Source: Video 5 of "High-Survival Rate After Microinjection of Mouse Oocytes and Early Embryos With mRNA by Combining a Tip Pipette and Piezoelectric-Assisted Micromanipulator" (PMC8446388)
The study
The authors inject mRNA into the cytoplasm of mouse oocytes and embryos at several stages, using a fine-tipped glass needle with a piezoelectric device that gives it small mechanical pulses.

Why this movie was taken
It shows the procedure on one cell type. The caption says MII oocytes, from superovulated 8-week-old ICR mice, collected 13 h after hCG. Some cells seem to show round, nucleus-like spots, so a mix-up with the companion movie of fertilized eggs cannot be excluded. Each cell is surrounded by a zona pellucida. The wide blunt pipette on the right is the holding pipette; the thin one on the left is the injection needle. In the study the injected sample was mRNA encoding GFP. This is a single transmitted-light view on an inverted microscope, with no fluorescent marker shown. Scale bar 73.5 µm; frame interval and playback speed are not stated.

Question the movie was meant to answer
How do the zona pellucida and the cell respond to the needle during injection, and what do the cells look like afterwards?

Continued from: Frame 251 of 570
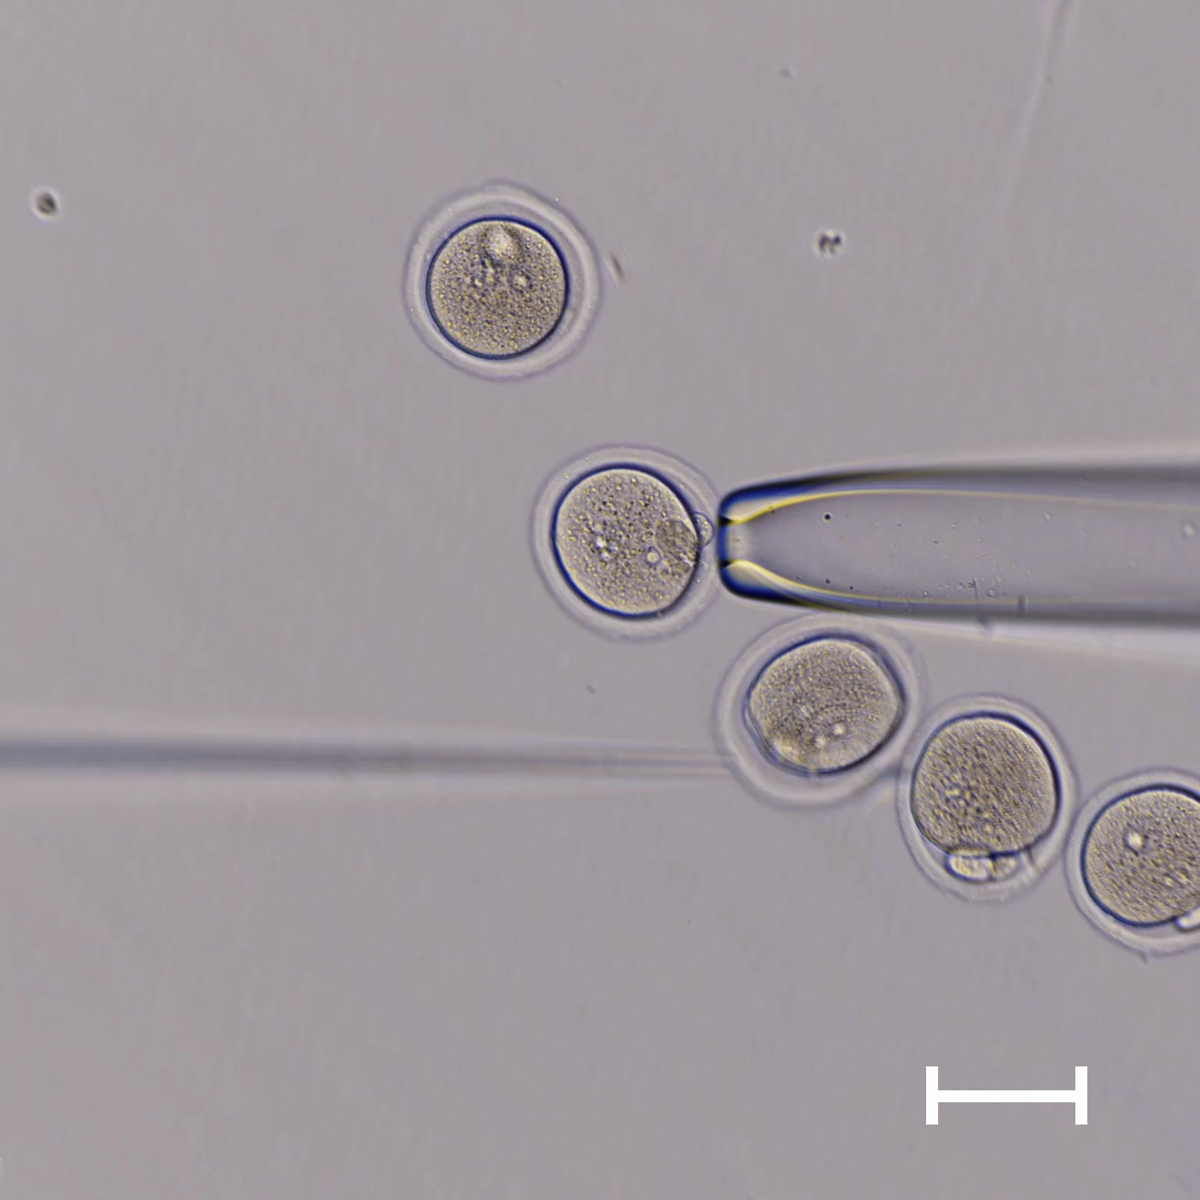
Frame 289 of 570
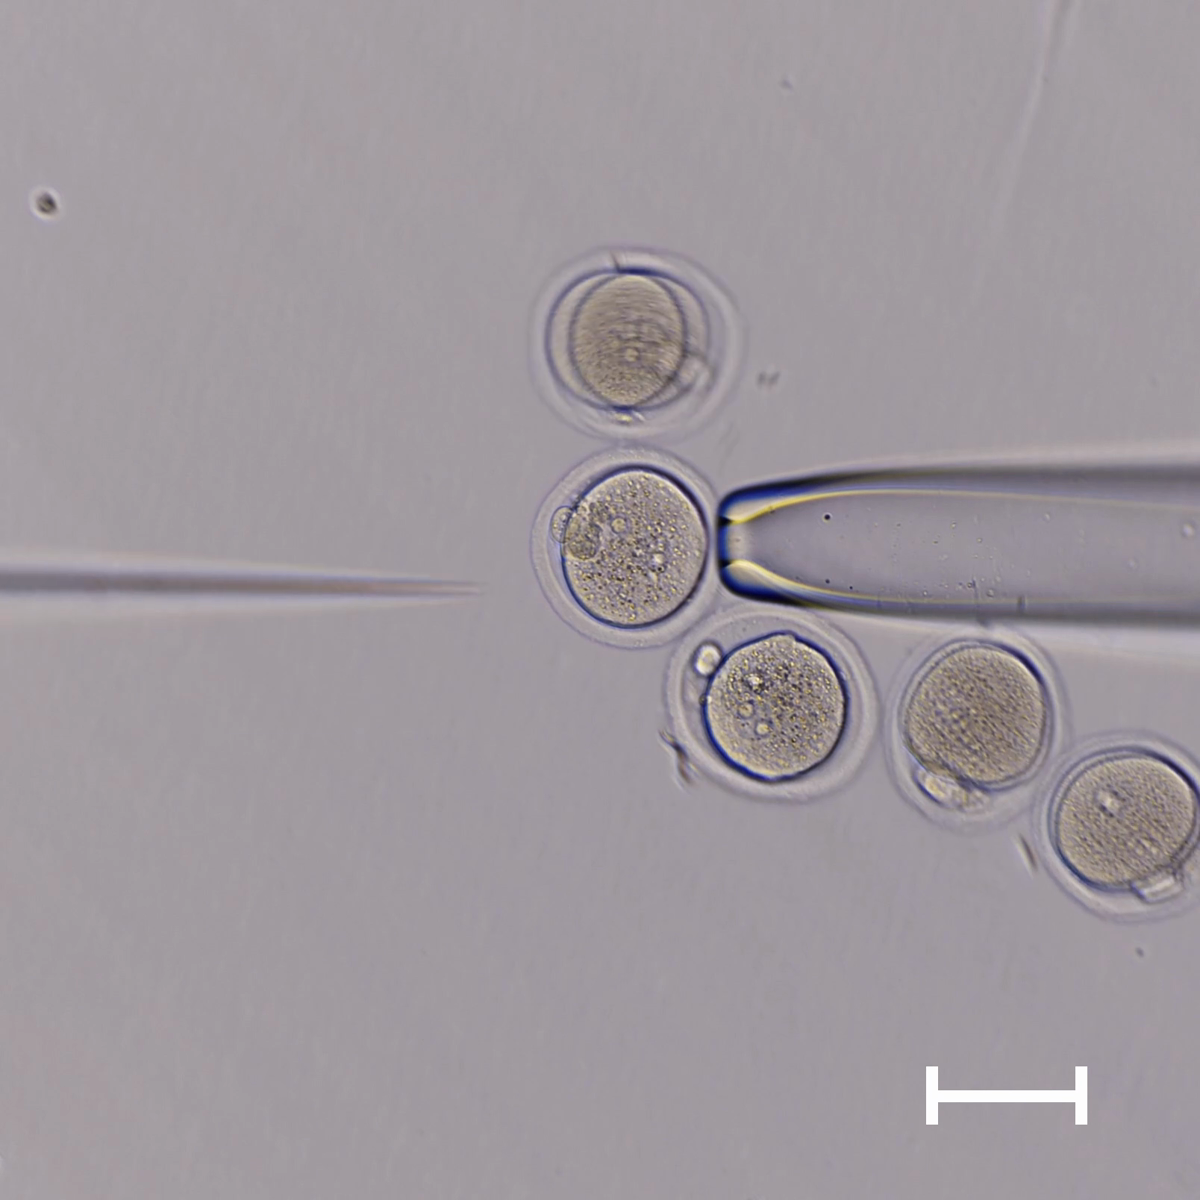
The fourth egg is being turned for injection, not clearly injected. The needle briefly folds its lower near flank and presses it against the holding pipette. The egg then leaves the pipette, moving roughly 90 µm toward the needle side, and is quickly recaptured round and smooth with its polar bodies turned by about a quarter turn. Release, flow and suction probably did that turning. A second off-centre push folds the flank again and rolls the egg another quarter turn, so the polar bodies end on the needle side. They and the clear bodies turn with the egg, so zona and egg probably rotate as one unit. No leakage is visible.

The needle then stirs the handled eggs. The untouched fifth egg and a loose debris particle both move about 70 µm toward the holding pipette, which suggests its suction draws fluid in; the fifth egg's doubled outline is overlapping images of this motion.

The third egg's fibre is visible again at its coat, so it had probably turned out of view, not rubbed off. Its polar body and contained granules show that it remains intact, with a small surface bump; mRNA delivery remains unproven.

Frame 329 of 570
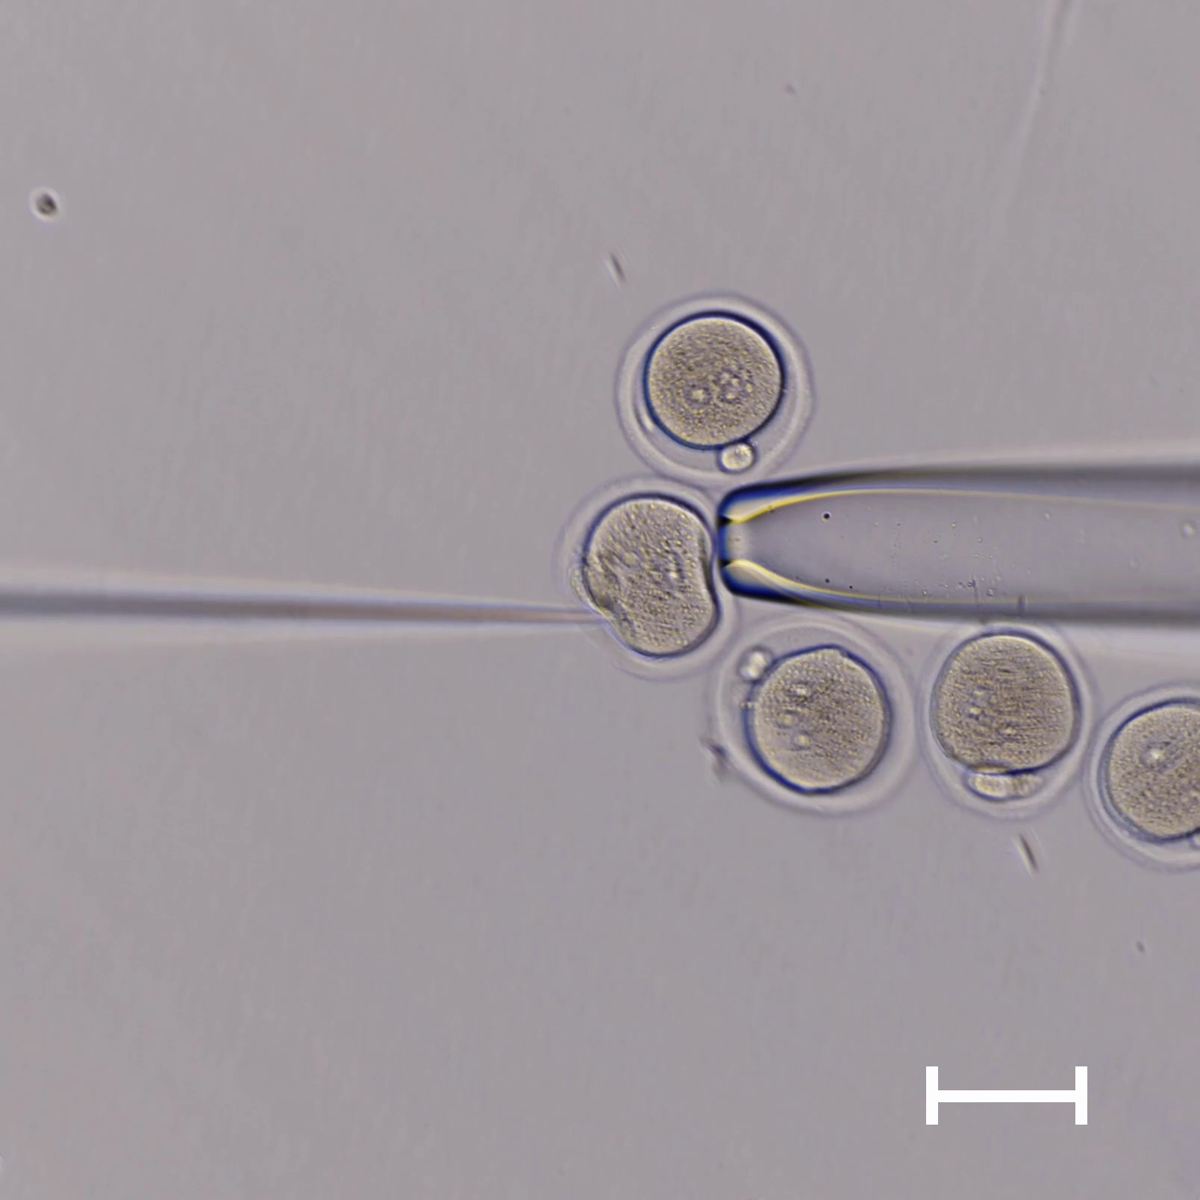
The fourth egg now takes the needle's push as squeezing rather than rolling. The tip first rested beside its polar bodies with almost no shape change, then pushed in and folded the egg on the needle side and on the holding-pipette side together. It rebounded to a round outline when the load eased, and is now being dented on both faces a second time. The blunt glass supplies the reaction force, so zona and egg indent there too. The egg narrows from about 69 to 50 µm at its waist while its nearly incompressible cytoplasm bulges into lobes either side.

This far-side dent suggests that the zona and cortex still carry load, and the rebound after the first squeeze shows that they do so elastically. No shaft is visible in the cytoplasm and no granules escape, so neither puncture nor mRNA delivery is shown yet. The handled eggs shift stepwise with each push, probably through zona contact or displaced fluid, and stay intact.

The fifth egg has settled, showing a single round outline, a polar body and clustered clear bodies resembling the nucleolus-like bodies of pronuclei, which strengthens suspicion of fertilization.

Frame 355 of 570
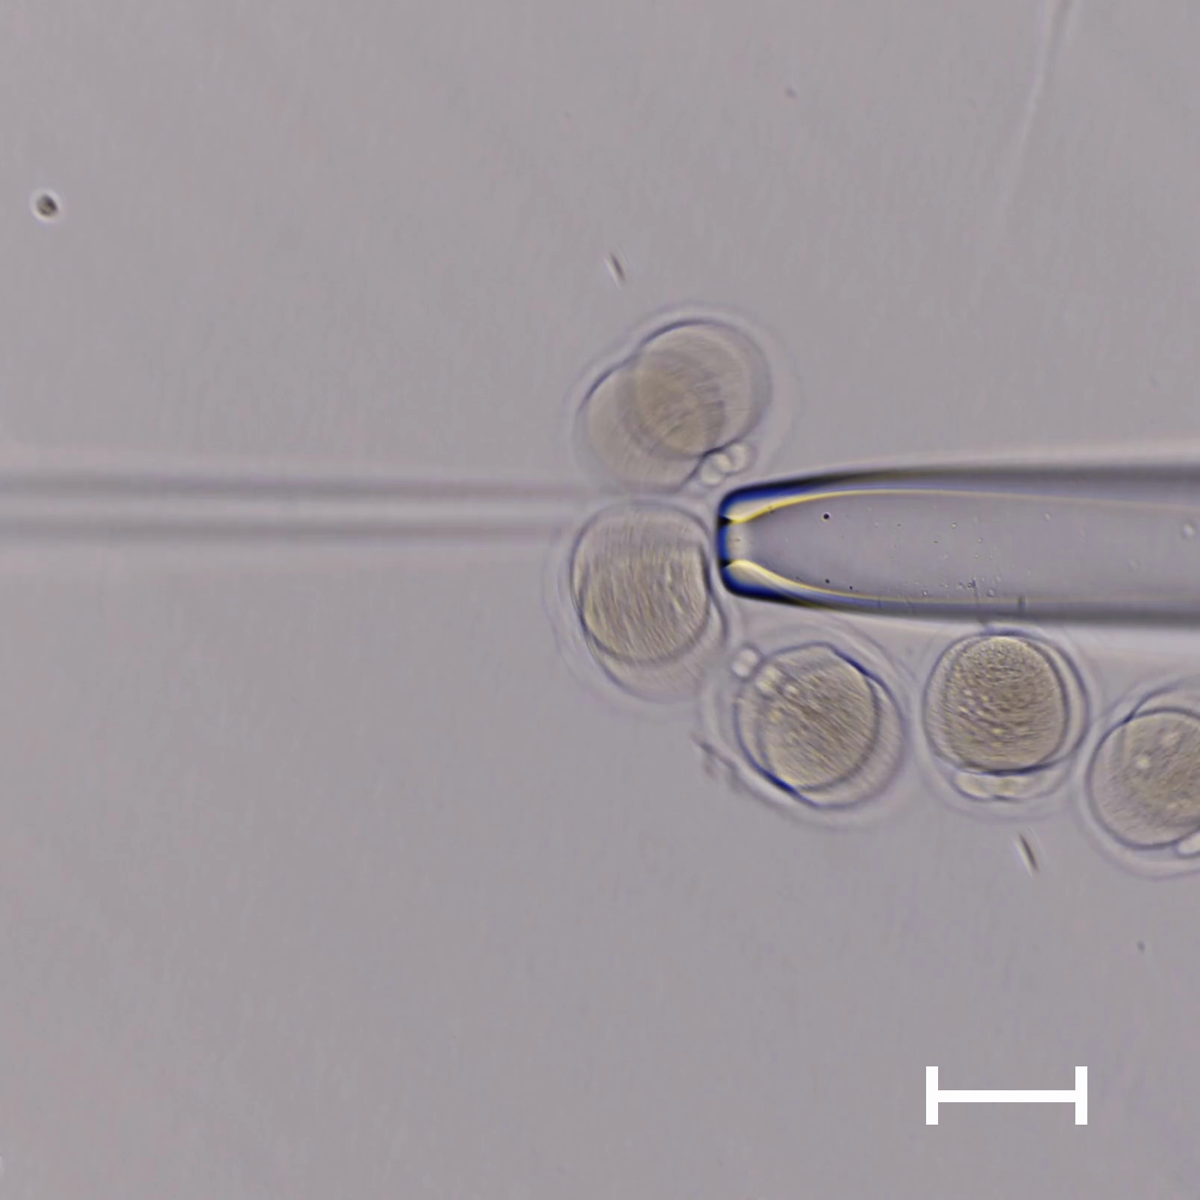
The fourth egg holds its two-sided dent and probably receives fluid during that hold. At about frames 345-346 a darker patch roughly 11 µm wide appears in its cytoplasm, about 20 µm beyond the needle-side fold and in line with the needle. The fold on the needle side eases at the same time, while the dent against the holding pipette remains. This fits a break in the stretched membrane at the tip, with the zona and the rest of the cortex still carrying the squeeze; the break itself is not visible.

Once the needle withdraws, both hollows disappear within a frame or two, so the deformation was mostly elastic. The egg is still slightly oval, about 68 by 77 µm, which could be slow viscous recovery of cytoplasm and cortex, or light contact with the holding pipette. Its granules, clear bodies and polar bodies remain within a continuous zona, with no visible leak, as expected if the wound resealed; that mRNA entered is not shown.

The raised needle now lies between the fourth and fifth eggs as they start to move, the fourth toward the handled eggs and the fifth toward the needle side. Contact or displaced fluid probably drives this changeover; the doubled outlines and curved granule streaks are overlapping images, not fusion, division or cytoplasmic streaming.

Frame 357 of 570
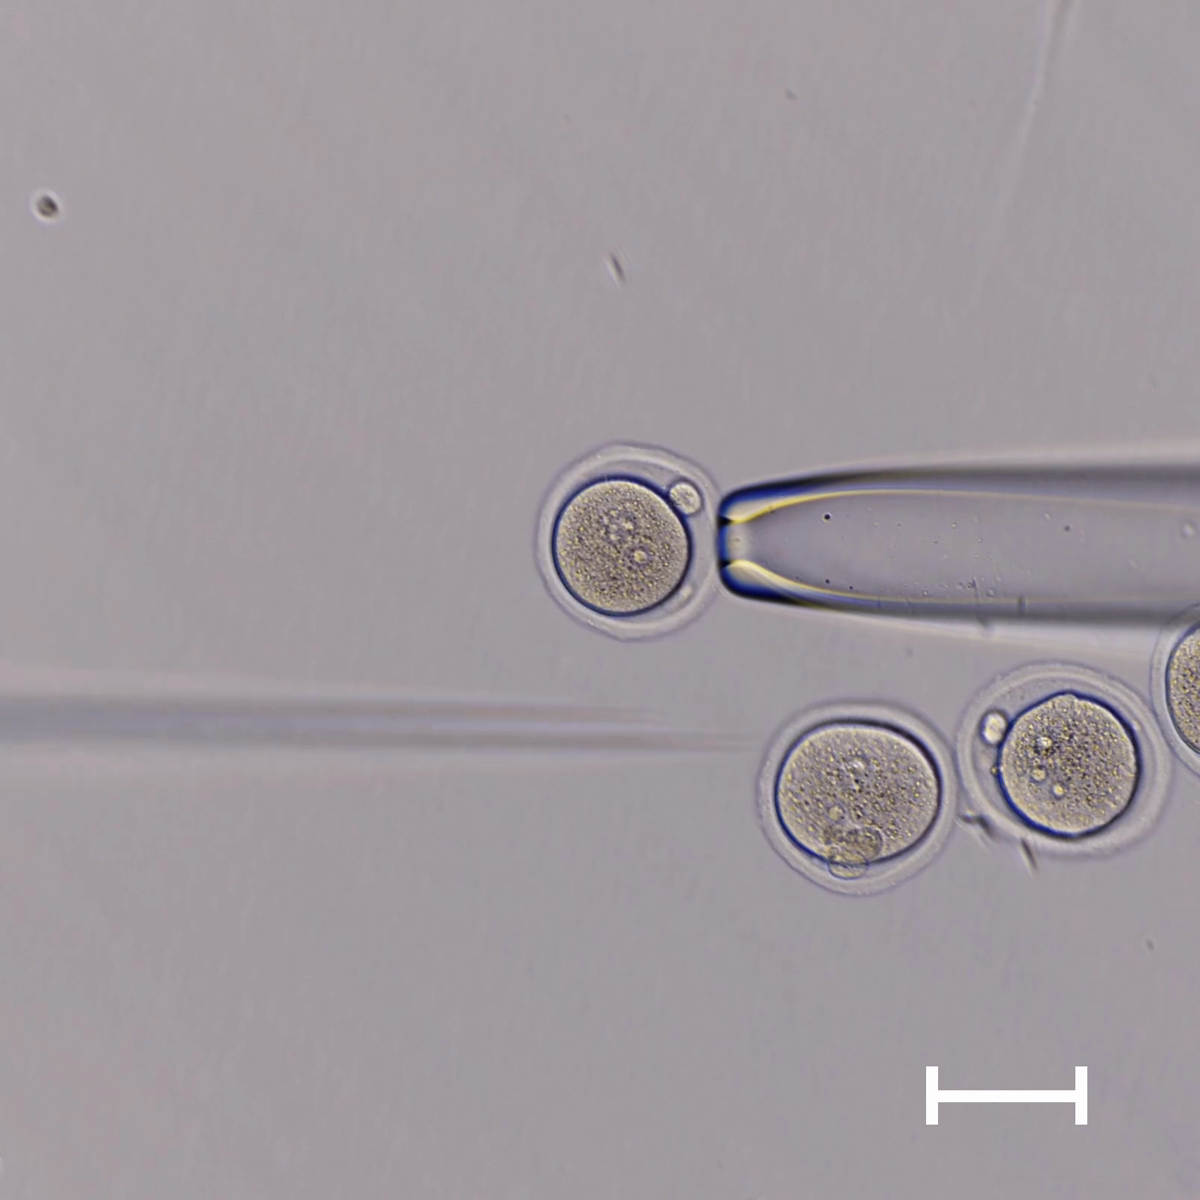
The fourth egg has been cleared from the holding pipette and keeps its oval shape, about 67 by 77 µm, inside a nearly round zona. The long axis lay across the needle's path after the dent. It now lies along it, and the polar bodies have swung a quarter turn from the needle side, so the oval turned with the cell. That argues against pipette contact as its cause. Slow recovery of the cortex and cytoplasm remains possible, but this egg also looked oval before needling, so the shape may be its own. Its granules and clear bodies stay enclosed by a sharp membrane, with no visible leak; mRNA delivery remains unproven.

The needle tip beside its zona probably pushed it into the line of handled eggs. The third egg moved about 120 µm, its fibre still on the coat and its surface still bumpy but closed.

The fifth egg, not yet needled, now rests at the holding pipette, round at about 65 µm. Its polar body and clustered clear bodies keep fertilization possible.

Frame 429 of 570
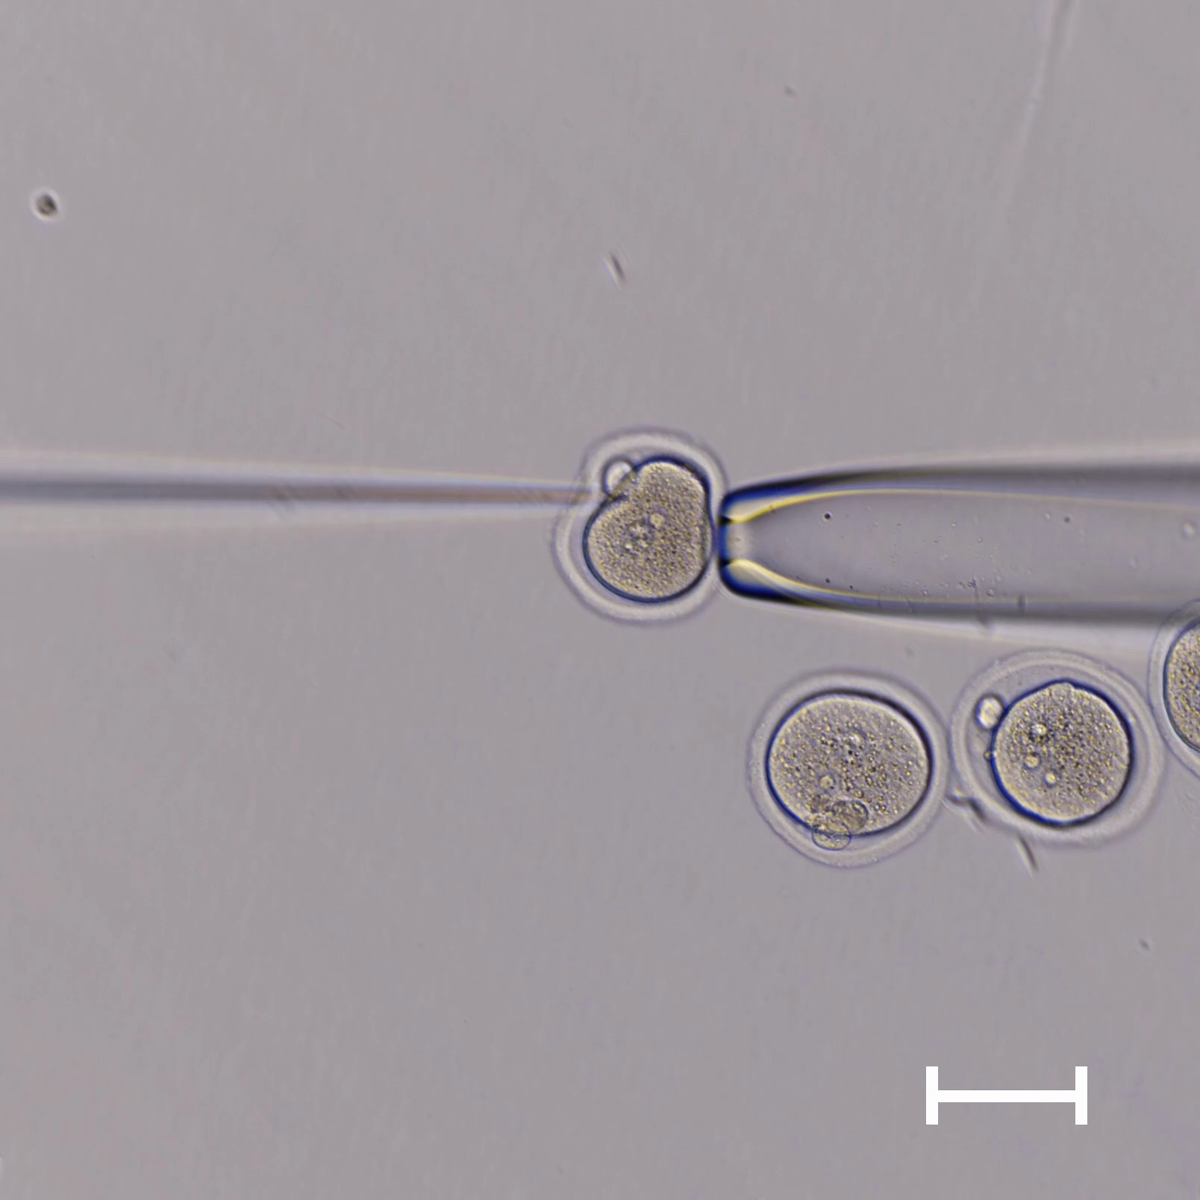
The fifth egg is first turned, then folded by the needle. The polar body swings roughly 105° from the holding-pipette side to the needle side, with the needle low on the near flank, so an off-centre push probably rolled the egg. The tip then rests at the zona with almost no deformation, which fits piezo pulses working on the coat, and only when it advances does a steep notch form beside the polar body, squeezing the egg into two unequal lobes.

The outer zona contour is notched too, and the perivitelline space nearly closes where the egg flattens against the pipette. The coat is therefore still carrying load: it may be only partly bored, or a narrow hole may grip the shaft and be drawn inward with it. The polar body is pressed against the egg but stays distinct, the clear bodies remain clustered, and no granules leak; neither membrane puncture nor mRNA delivery is shown yet.

The fourth egg is still oval, about 68 by 77 µm, with no further rounding, so this is more likely its own shape than slow recovery. The third egg stays closed and slightly bumpy.

